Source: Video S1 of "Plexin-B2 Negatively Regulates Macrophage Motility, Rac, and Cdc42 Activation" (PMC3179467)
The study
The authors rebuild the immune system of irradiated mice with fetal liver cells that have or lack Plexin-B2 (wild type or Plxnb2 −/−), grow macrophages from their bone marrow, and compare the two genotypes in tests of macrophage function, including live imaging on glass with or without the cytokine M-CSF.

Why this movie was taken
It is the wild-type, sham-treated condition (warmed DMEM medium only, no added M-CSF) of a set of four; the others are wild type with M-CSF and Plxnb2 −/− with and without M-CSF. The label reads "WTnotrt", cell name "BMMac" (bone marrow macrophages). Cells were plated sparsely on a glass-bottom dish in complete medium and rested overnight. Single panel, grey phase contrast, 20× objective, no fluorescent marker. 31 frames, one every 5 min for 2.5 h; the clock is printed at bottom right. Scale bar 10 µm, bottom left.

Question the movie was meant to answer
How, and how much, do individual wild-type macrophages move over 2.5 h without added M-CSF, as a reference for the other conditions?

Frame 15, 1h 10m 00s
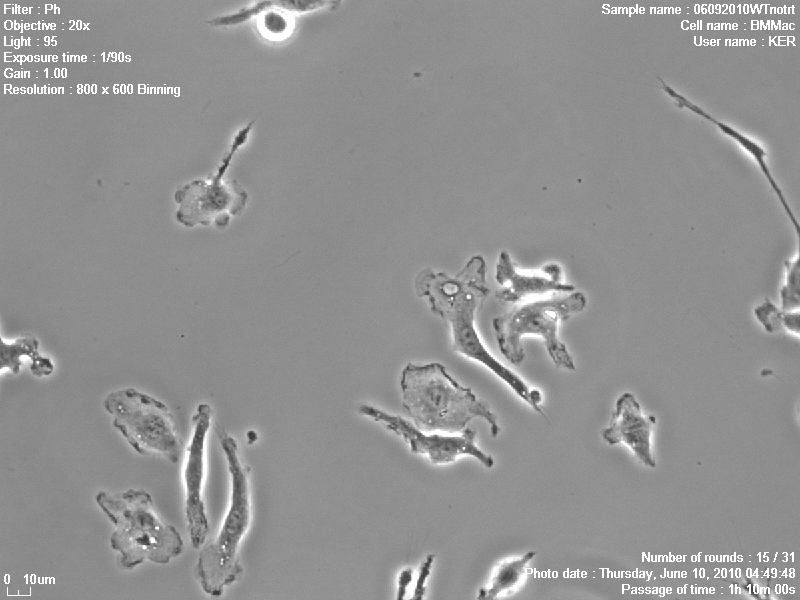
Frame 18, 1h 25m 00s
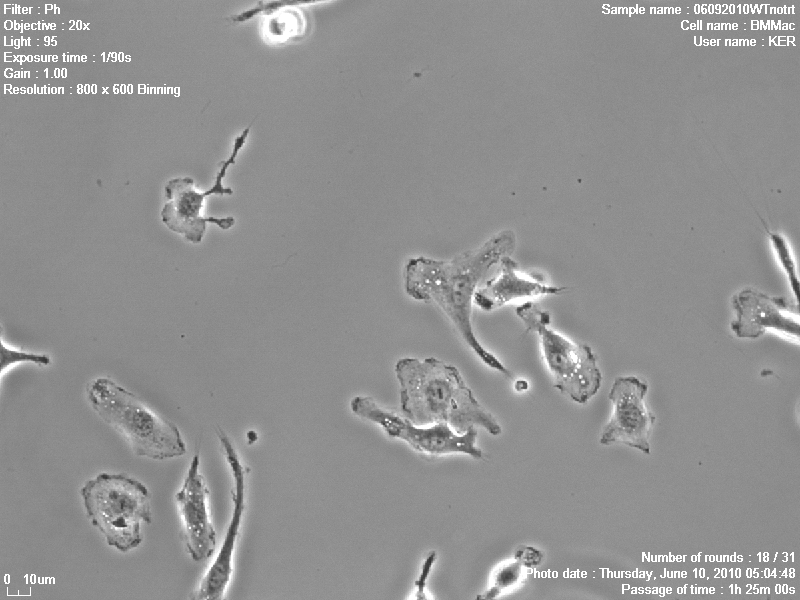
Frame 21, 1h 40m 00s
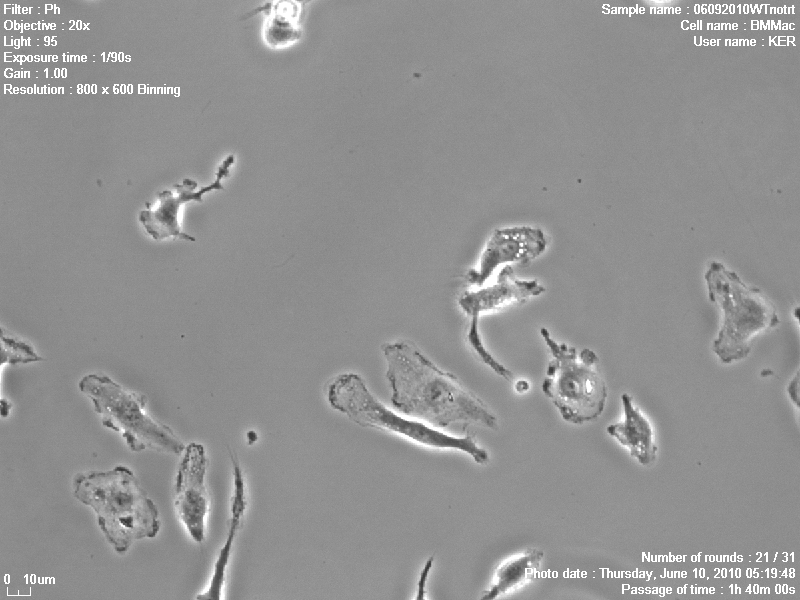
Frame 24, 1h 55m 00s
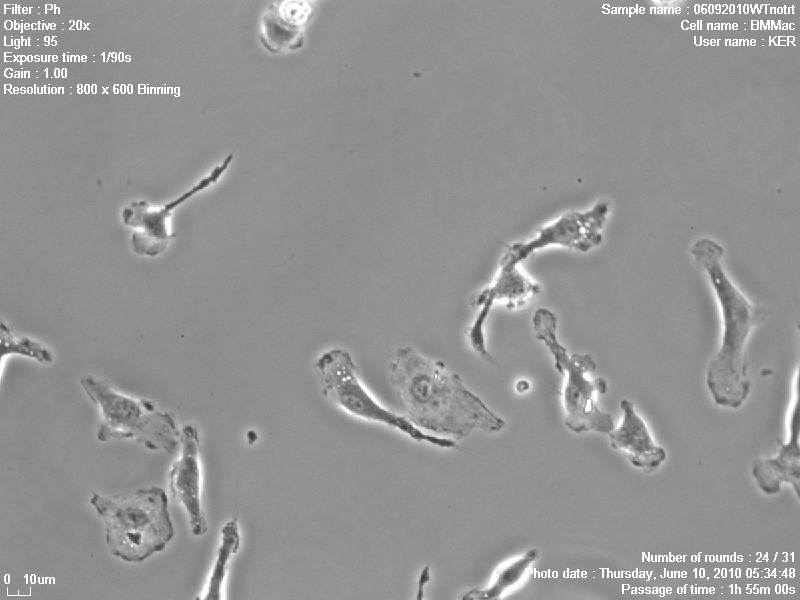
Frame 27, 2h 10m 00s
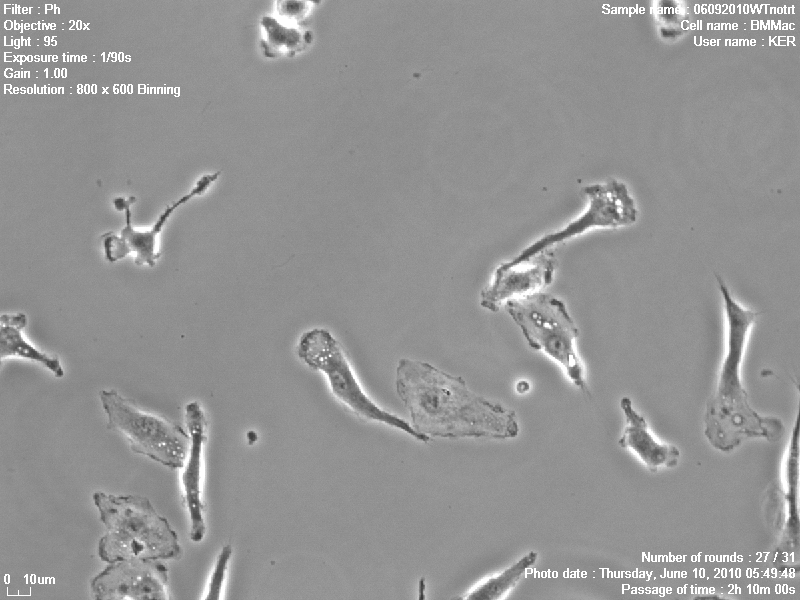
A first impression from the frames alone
The winning front is the one beside a neighbour, while the lobe facing free glass collapses. Seen: the long cell's fork has one lobe facing open glass and one beside the compact macrophage. The open-side lobe collapses around frames 20-21, while the other grows past the neighbour, takes the nucleus, and the cell body and tail cross or overlap that neighbour for over half an hour. Known: simple contact inhibition of locomotion predicts loss of the contacting front. Inference: contact here either did not repel or met a part of the neighbour (side or rear) that does not trigger repulsion, or the neighbour gave guidance or traction. It is a counterexample, in the same cell group, to the contact inhibition suggested for the crescent cell, and it matters because Plexin-B2 is a candidate contact-signalling receptor.

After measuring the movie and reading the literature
Forked macrophage keeps the front skirting its neighbour
In one macrophage with two competing fronts, the front facing empty glass collapsed and the one passing a neighbour survived, but the surviving tip had itself turned into empty glass, so this one event does not show that contact fails to repel.

Limits first. This is one event in one cell. Membrane contact, which cell lies on top, and cause cannot be tested here: the images are unlabelled phase contrast at 5-min spacing. Nothing tests Plexin-B2.

What is seen. In the wild-type movie without added M-CSF, a long macrophage forks into a lobe over open glass and a lobe beside a compact neighbour. The open-side lobe grows to 380 µm² at frame 19, falls to 134 at frame 20 and is gone at frame 21; the upper lobe rises from 135 to 474 µm² over frames 18-22 (early upper-lobe values include some neighbour). The nucleus leans to the open lobe until frame 19 and is in the upper lobe by frame 21. The body and tail then cross the neighbour's outline until about frame 25-26. The described outcome is real and is not explained by repeated frames or, from frame 19, by drift.

Why it is not a counterexample to contact inhibition. The upper lobe closely abuts the neighbour in frame 17, but in frame 18 its tip points past the neighbour into bare glass and stays so. So at the time of the decision both leading edges faced bare glass. By eye the flank facing the neighbour drew back, but a brightness profile did not confirm this, and a thin film may still bridge the gap. The neighbour also moved into the crotch of the fork and may have crossed the stalk in frame 20, so the losing lobe was not cleanly neighbour-free either. The labels 'contacting' and 'free' do not fit the two lobes.

Other movies. Crossing or overlapping cells occur in 3 of 3 movies opened, covering both genotypes; S2 appears to continue the S1 field, so it is not independent. Of five further hand-picked cases, one resembles this event without shown contact, one went the opposite way, one had no obvious neighbour, one was uninformative, and one lobe advanced despite meeting a neighbour but had no clear rival. No rule and no genotype difference can be drawn.

Literature. The source paper plots velocities (Figure 5) and does not discuss forks or collisions in what was read. The nearest opened paper, PMC12757058, shows bone-marrow macrophages resolving competing arms. Non-repelling contact with a cell's rear is known in hemocytes (PMC4398973), and walk-past is a recognised outcome (PMC5161303).

Verdict. Most likely ordinary fork resolution with a sidestep round a neighbour. The only idea left, untested, is that a neighbour entering the fork picks the losing lobe.

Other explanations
1. The neighbour caused loss of the open-side lobe by entering the crotch and crossing the stalk. For: timing in frames 17-20; lobe growing until 19. Against: the first possible pieces beyond the stalk and the shrinkage fall in the same 5-min interval, so order is unresolved, and ownership of the pieces is unproven. About 0.15.
2. First reader's reading: contact gave guidance or traction, or did not repel. For: the lobe on the neighbour's side wins; a thin film may still bridge the gap in frame 18. Against: winning tip faces bare glass. About 0.1.
3. The part touched (side or rear) does not trigger repulsion. For: known in fly hemocytes (PMC4398973). Against: the side met is the one that then advances. About 0.05 as the sole explanation.
4. Projection or halo artefact. The lobes and their fates are real; only 'contact' could be an artefact, and it cannot be excluded.

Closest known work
PMC12757058 (opened at passages), nearest: bone-marrow macrophages and HUVECs on hexagonal networks, winning and losing arms scored. Same: a macrophage fork resolved by loss of one arm. Differs: patterned tracks, no neighbour. Left as new: only an anecdote of a neighbour present at the fork.
PMC4398973 (opened at passages): in fly hemocytes no actin fibre or repulsion on touching another cell's rear or a static cell's lamella. Same: outcome depends on the part met. Differs: in vivo, no fork.
PMC5161303 (opened at passages): reversal, sticking, walk-past, chaining; walk-past 1.6% in neural crest. Same: passing is a recognised outcome. Differs: narrow strips, other cells.
PMC5482063 (opened at passages): Plexin-B1 activation gives local retraction and distal protrusion in osteoblast-lineage cells. Differs: other receptor and cells.
PMC2927909 (opened at passages): review of contact inhibition; background.
PMC10150694 (abstract only): competing leading edges in neutrophil-like cells in channels.

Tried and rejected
Phase correlation on an empty patch and one debris window gave unstable values (noise, passing cells); only the debris ring in frames 19-31 was used. The first frame-difference measure overflowed in 8-bit and was redone. A brightness profile meant to test flank withdrawal was inconclusive. Other forks: S3 frames 8-14, the lobe beside a neighbour's tail wins, but a gap remains in frames 9-12 and contact in 13-14 is at most with retraction fibres. S3 frames 2-6, neighbour-side arms lost and free-glass lobe wins: the opposite outcome. S3 frames 2-7, no obvious neighbour at the lobes. S4 frames 6-9, losing arm and winning lobe both met other cells: uninformative. S4 frames 9-11, a new lobe meets another cell's stalk and still becomes the front: supports tolerance of contact, but there was no clear open-glass rival. This is 5 hand-picked cases, neither blind nor exhaustive. Wound movies S5-S6 not opened (10-min frames, dense sheet).

